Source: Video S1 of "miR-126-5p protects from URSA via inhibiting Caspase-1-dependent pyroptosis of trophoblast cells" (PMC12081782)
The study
The authors ask whether pyroptosis, an inflammatory form of programmed cell death that runs through Caspase-1 and the pore-forming protein GSDMD, occurs in trophoblast cells in unexplained recurrent spontaneous abortion, and whether the microRNA miR-126-5p affects it. They use patient villous tissue, mouse pregnancies and cultured human trophoblast lines.

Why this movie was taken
It goes with the setting up of a cell culture model in which homocysteine (40 mmol/L) is added to induce pyroptosis. The cells are most likely HTR-8/SVneo, the line the methods name for live filming in 24-well plates on a ZEISS Celldiscovery 7; the text citing the video also mentions JEG-3. The methods say filming was done after 8 h. It is a single greyscale transmitted-light view with relief-like contrast and no fluorescent marker. Whether these cells also received a miR-126-5p mimic, inhibitor or control is not stated. Frame interval, total duration and scale are not given, and no clock or scale bar is visible in the frames supplied.

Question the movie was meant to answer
How do the shape and surface of trophoblast cells behave over time under homocysteine treatment, and do any of them die, and in what way?

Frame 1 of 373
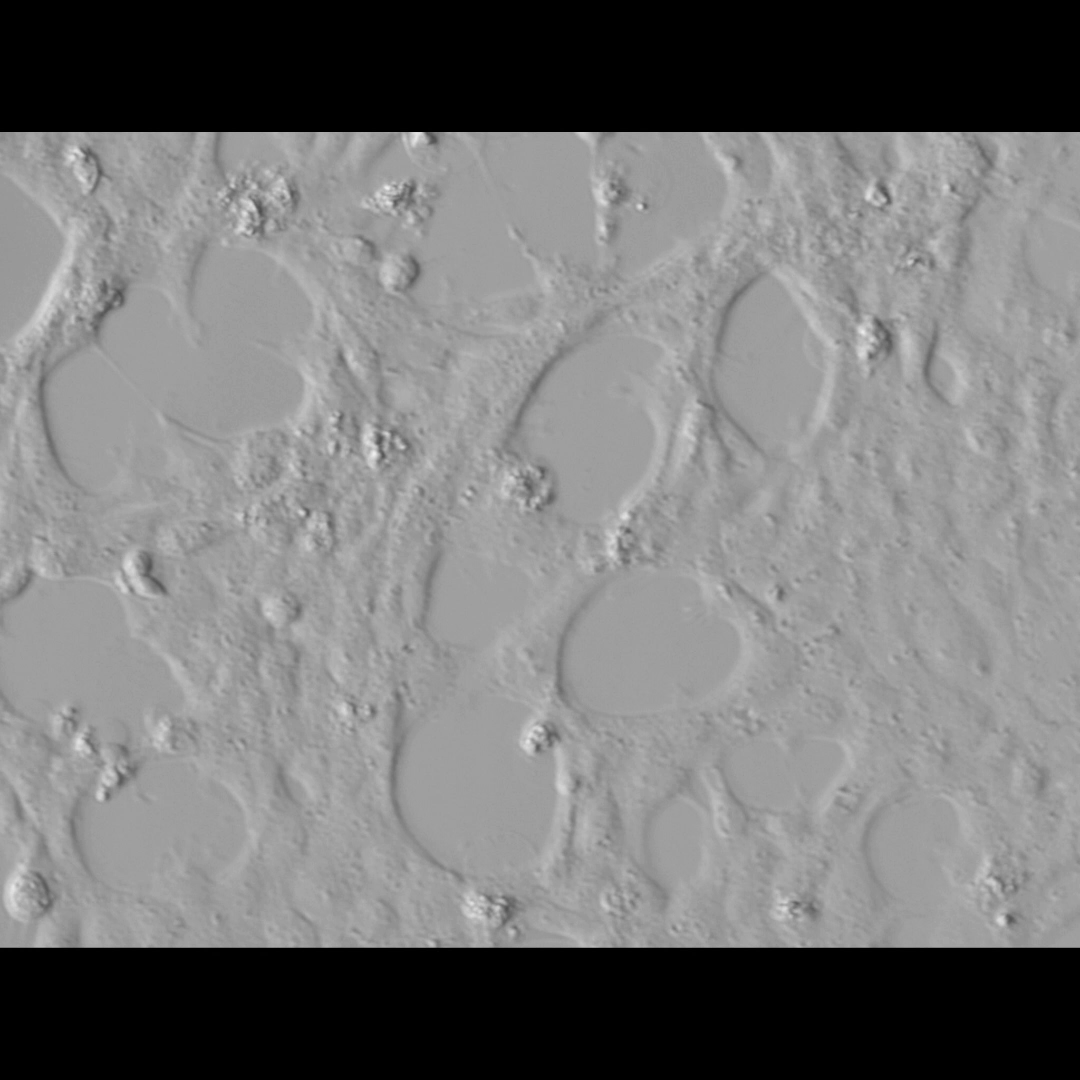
These are cultured human trophoblasts, most likely HTR-8/SVneo, a line modelling the invasive placental cells that anchor the conceptus in the uterine wall. The cells hold themselves flat by adhering to the dish and to one another while actomyosin tension pulls on those contacts. Homocysteine is meant to push them into pyroptosis. In that pathway, as known from other work, Caspase-1 cleaves GSDMD, whose freed fragment forms plasma-membrane pores that lead to lysis. Macrophages in pyroptosis can balloon (PMC9754625), yet other work reports little swelling and flattened cells because the pores pass all ions (PMC5752838). Apoptotic cells would instead shrink and bleb into fragments. With no marker here, shape can suggest a route but cannot show Caspase-1 or GSDMD activity.

At this point most cells are attached and spread, forming a continuous sheet interrupted by cell-free spaces. Smooth, inward-curving margins suggest cell edges under tension, and thin strands crossing some spaces are probably retraction fibres or stretched processes. The spaces could reflect retraction or incomplete confluence. A minority of cells are rounded, which may mean division, loose attachment or injury.

Some cells have probably already died lytically: a faint, smooth envelope bulges from the grape-like cluster on a strand in the upper space, and another faint sphere sits by the clumps between the two left-hand spaces. Without an untreated control, these deaths cannot be assigned to homocysteine.

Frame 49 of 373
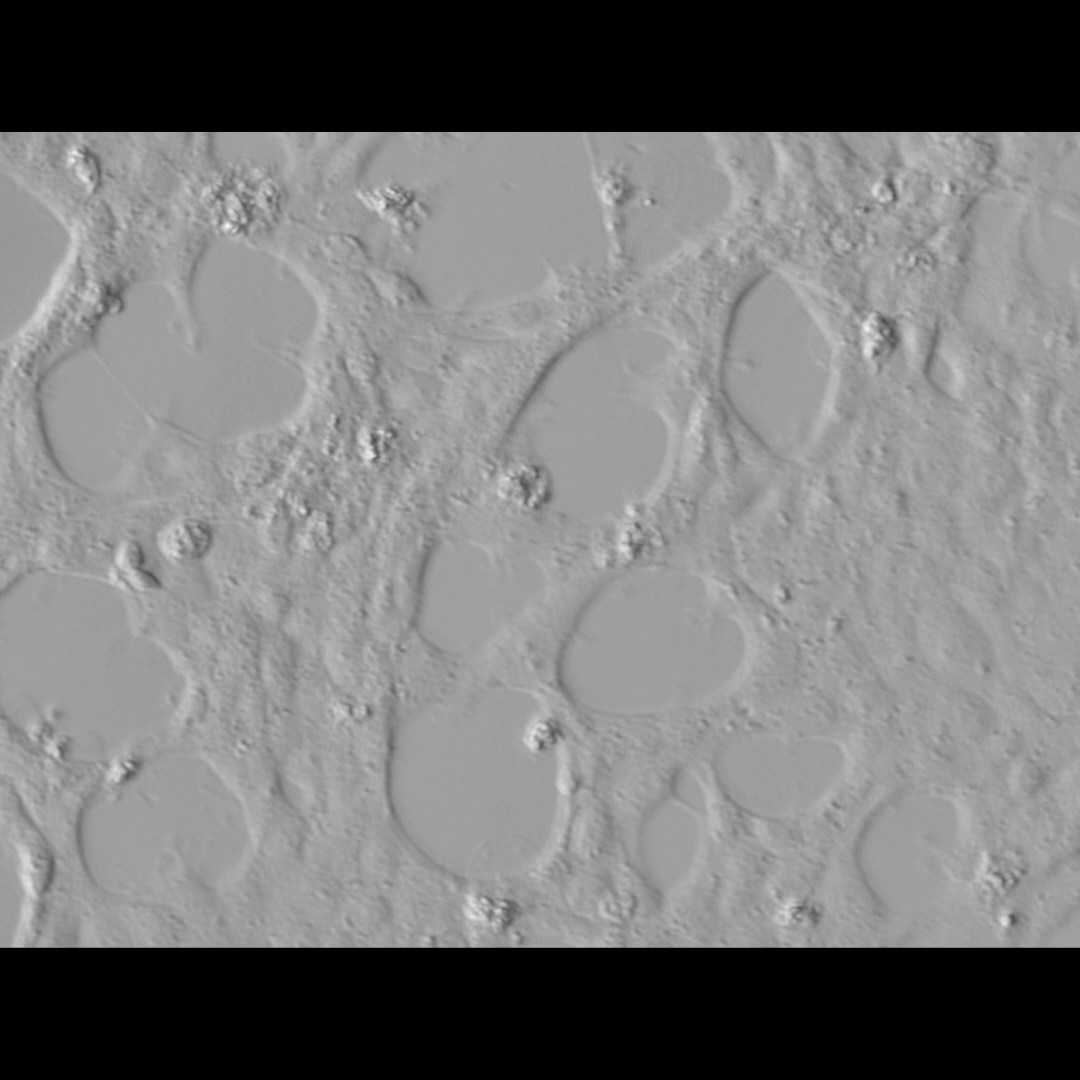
The trophoblasts are still mostly alive, remodelling their adhesions and dividing, with no wave of lysis. The rounded cell near the lower-left edge apparently completes mitosis: early in the interval a waist cuts it into two touching lobes, as expected of cytokinesis, and both halves then elongate and settle along the margin. Other rounded cells flatten back down. Two smooth ones, beside the large upper space and within the sheet, sink into it, and a lumpy one between the two left-hand spaces spreads along their border. Dying cells rarely do this, so rounding or a lumpy surface alone is not evidence of damage.

Beside the left-hand space, a flat oval cell draws in to a compact ball and by the end carries a bar-like ridge across its middle. That fits mitotic rounding, with chromosomes probably aligning at a metaphase plate, better than blebbing death. It does not balloon.

A strand across the upper space is lost, probably detached or retracted under tension, while most spaces keep their outlines. Most grape-like clusters and the faint envelope in the upper space persist, as expected of already dead remnants.

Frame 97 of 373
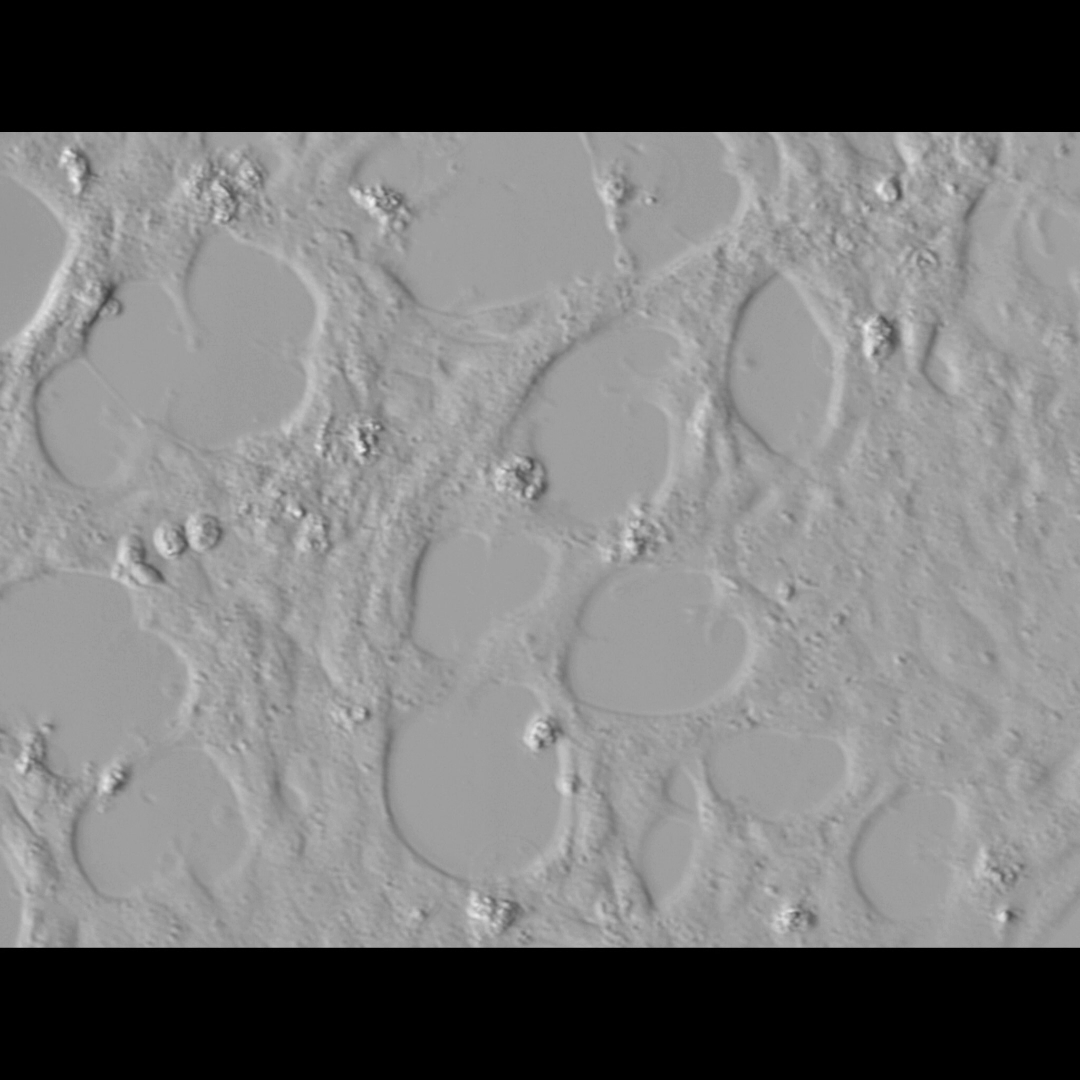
A second trophoblast proves healthy enough to complete mitosis. The rounded cell beside the pair at the left-hand space holds its shape for most of the interval with a bar-like ridge across its middle, probably chromosomes aligned at the metaphase plate. The ridge then loses definition, and late in the interval the cell quickly becomes two smaller, touching spheres, separated roughly perpendicular to the bar. That sequence fits anaphase and cytokinesis, in which an actomyosin ring pinches the cell in two; the daughters have not yet flattened.

Elsewhere the sheet stays adherent, and its spaces shift only slightly at their margins. The two presumed daughters at the lower-left edge flatten further into the sheet, while the upper-left cluster breaks into looser clumps, perhaps as the cells beneath move. No cell newly balloons or lyses, so homocysteine has not uniformly stopped division or triggered widespread lytic death.

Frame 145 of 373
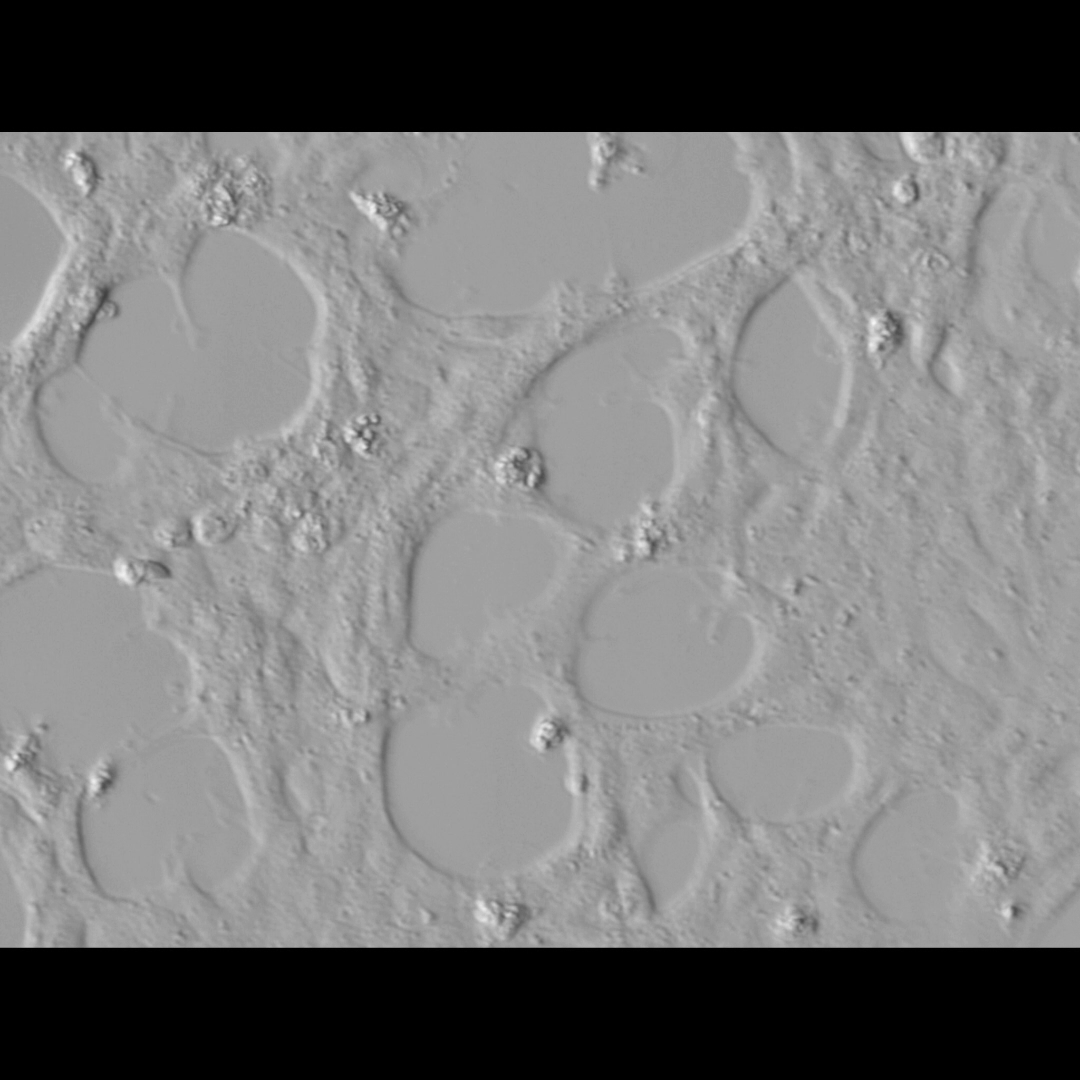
The two presumed daughter cells are re-attaching, which strengthens the mitosis reading. Beside the left-hand space, both stay rounded for a while, then lose height, and by the end they are low, granular mounds blending into the sheet. Cells leaving mitosis probably do this by relaxing their rounded cortex and rebuilding adhesions, which requires an intact membrane and a working cytoskeleton. One member of the neighbouring compact pair does the opposite: it turns lumpy, compacts and slides onto the margin of the space, a possible early sign of death.

Tension still pulls on the network. The remaining strand across the upper space thins, then gives way abruptly to a faint thread, and the grape-like cluster hanging on it is drawn toward the upper side with its old envelope, as expected when a stretched process loses its lower anchor and recoils. The central space widens more slowly, as its upper margin retreats and a small projection withdraws, probably through local cell retraction. Near the upper-right edge a cell becomes thicker and rounder, which could be mitotic rounding or early detachment.

No cell newly balloons or lyses, so nothing in this interval points to pyroptosis.

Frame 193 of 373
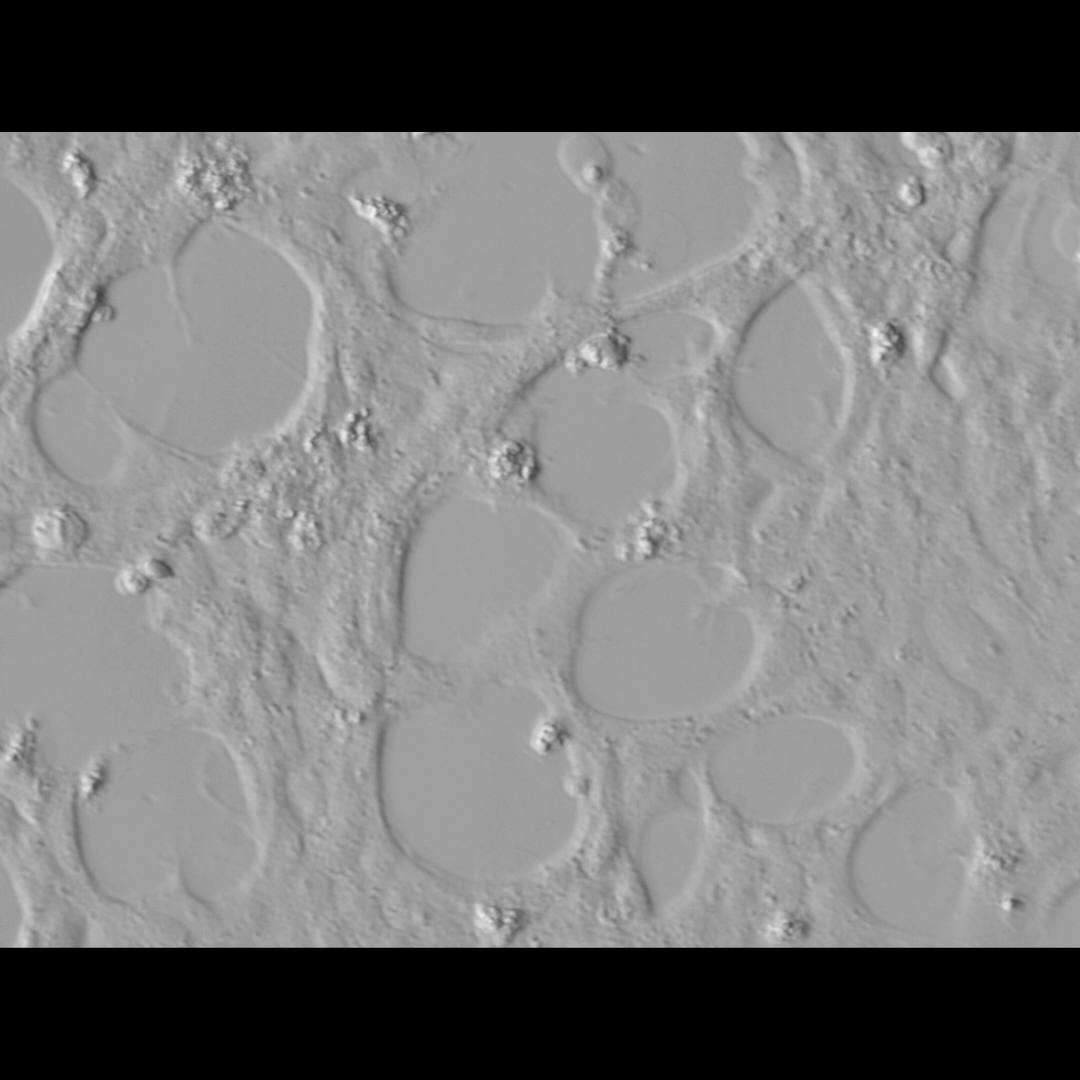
At least two trophoblasts now contract in a way that suggests dying, within a mostly living sheet. Between the upper and central spaces, a spread cell's margin turns beaded, then the cell rapidly gathers into a compact, lumpy body and leaves a clear gap behind. This fits strong actomyosin contraction with blebbing, which looks apoptosis-like, although pyroptotic cells can bleb and a living cell may recover.

In the upper space, the clump drawn upward earlier drops back to bridge the gap, followed by a rounded body, probably a cell that held its upper anchor, let go and contracted. This body breaks into smaller lobes, and a smooth, faint balloon holding a dense granule then swells from it, with a second envelope beside it by the end. Water entry probably lifts membrane off a weakened cortex, through GSDMD pores or secondary necrosis. The envelope already attached to the old clump persists unchanged. A much smaller smooth cap also forms on the lumpy member of the pair beside the left-hand space.

Division continues. The presumed daughters flatten further, a low cell above the left-hand space rounds up with a bar-like ridge, probably for mitosis, and the rounded cell near the upper-right edge becomes two touching bodies, a possible division cut off by the edge of the view.

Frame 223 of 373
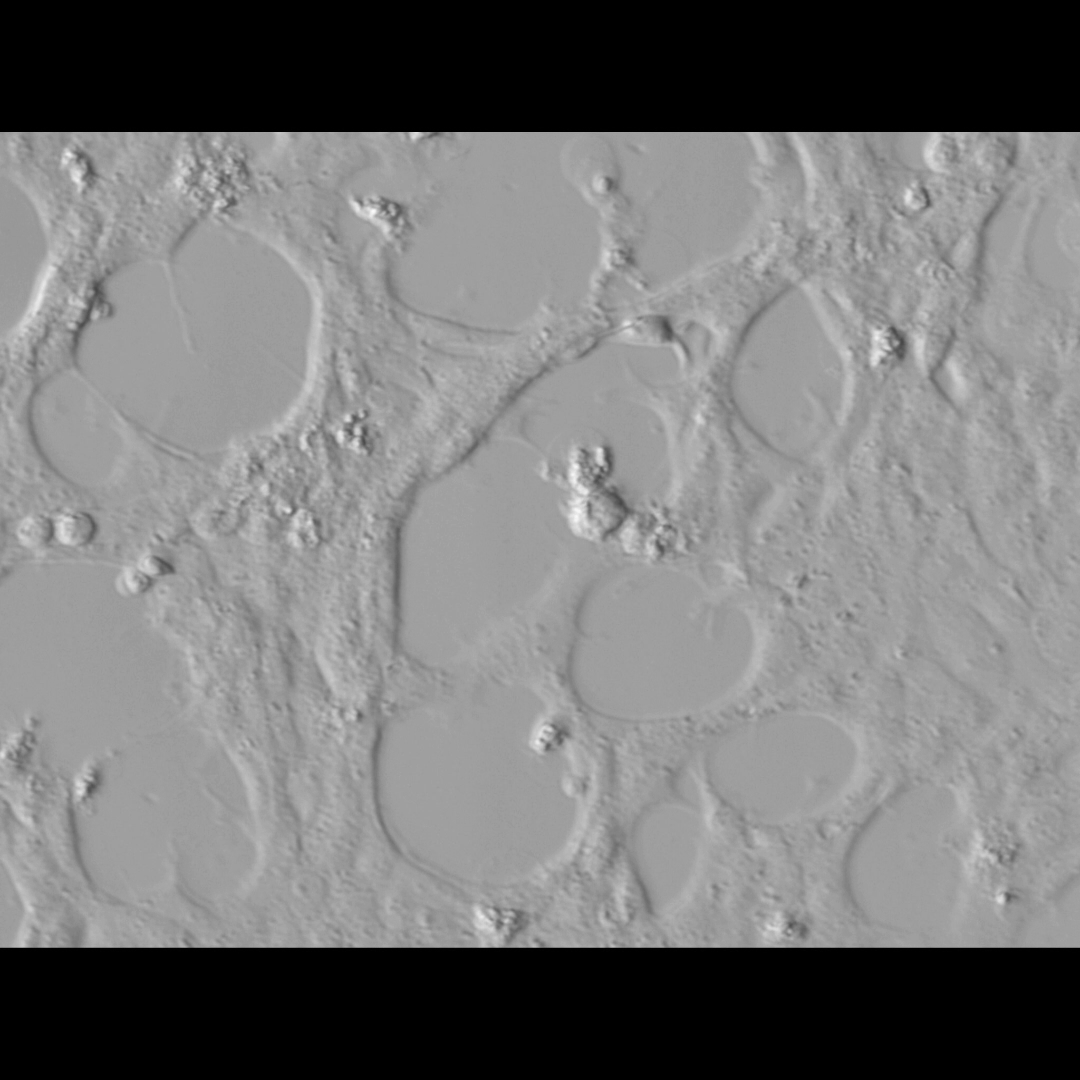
The sheet loses another bridge as a trophoblast lets go of its neighbours and contracts. The cell spanning the central space and the one below first turns granular and thick at its left end. It then detaches abruptly and recoils toward its right-hand anchor, carrying the knobbly cluster with it and merging the two spaces. Actomyosin tension probably outpulled weakening adhesions. The cell ends as a compact, lumpy body without ballooning, so it could be early apoptosis-like death or reversible retraction. The bridge between the two left-hand spaces, by contrast, thins gradually to faint threads.

Reversal is a real possibility here: the contracted cell between the upper and central spaces gradually loses its blebs and stretches into a smooth spindle with a process, so strong contraction had not committed it to death.

Above the left-hand space, the rounded cell becomes two touching spheres late in the interval, supporting another mitosis. The balloon in the upper space enlarges slightly and fades without visibly rupturing. The knobbly cluster, now lying over bare dish, shows a faint envelope of its own, so it is probably the remnant of an earlier lytic death.

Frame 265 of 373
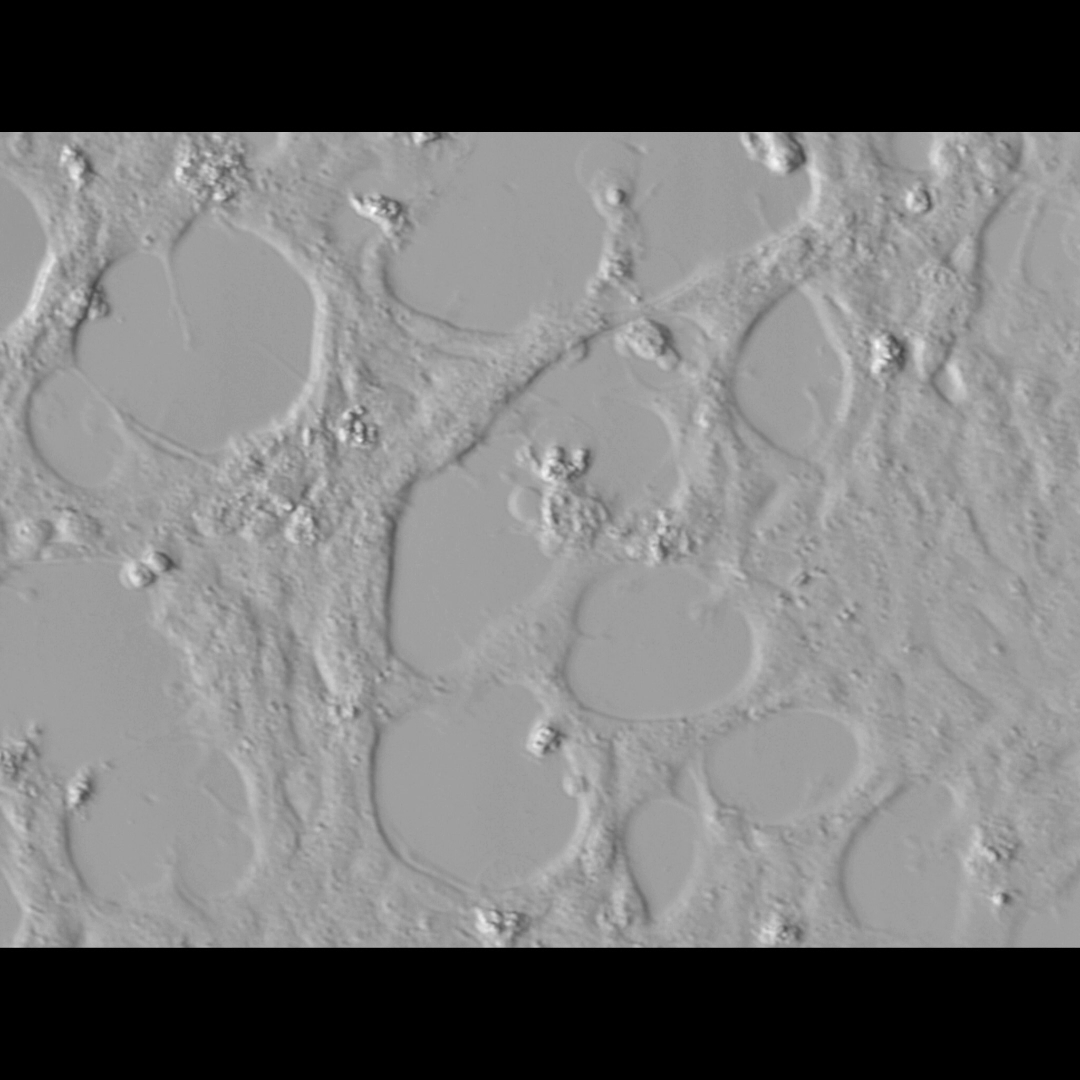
The recoiled trophoblast in the central space now looks committed to death rather than reversible retraction. It stays compact for most of the interval and puts out short, finger-like protrusions. Then, abruptly at the end, its body loses relief and a smooth, faint balloon appears on its free side. Loss of optical density beside a balloon suggests that its membrane is failing and water is entering. This follows the contraction-then-ballooning order already seen in the upper space and is compatible with GSDMD pores, but because contraction came first, secondary necrosis after apoptosis remains possible.

The spindle cell between the upper and central spaces gradually shortens and roughens, then quickly rounds into a blebbing body with a smooth lobe at one end, so its earlier recovery was temporary and it is again a death candidate. Late on, a strand at the right of the upper space turns lumpy and gathers into a thick body, widening the gap.

Meanwhile the newest pair of daughters flattens above the left-hand space, so division and re-adhesion continue alongside scattered, unsynchronised collapse.

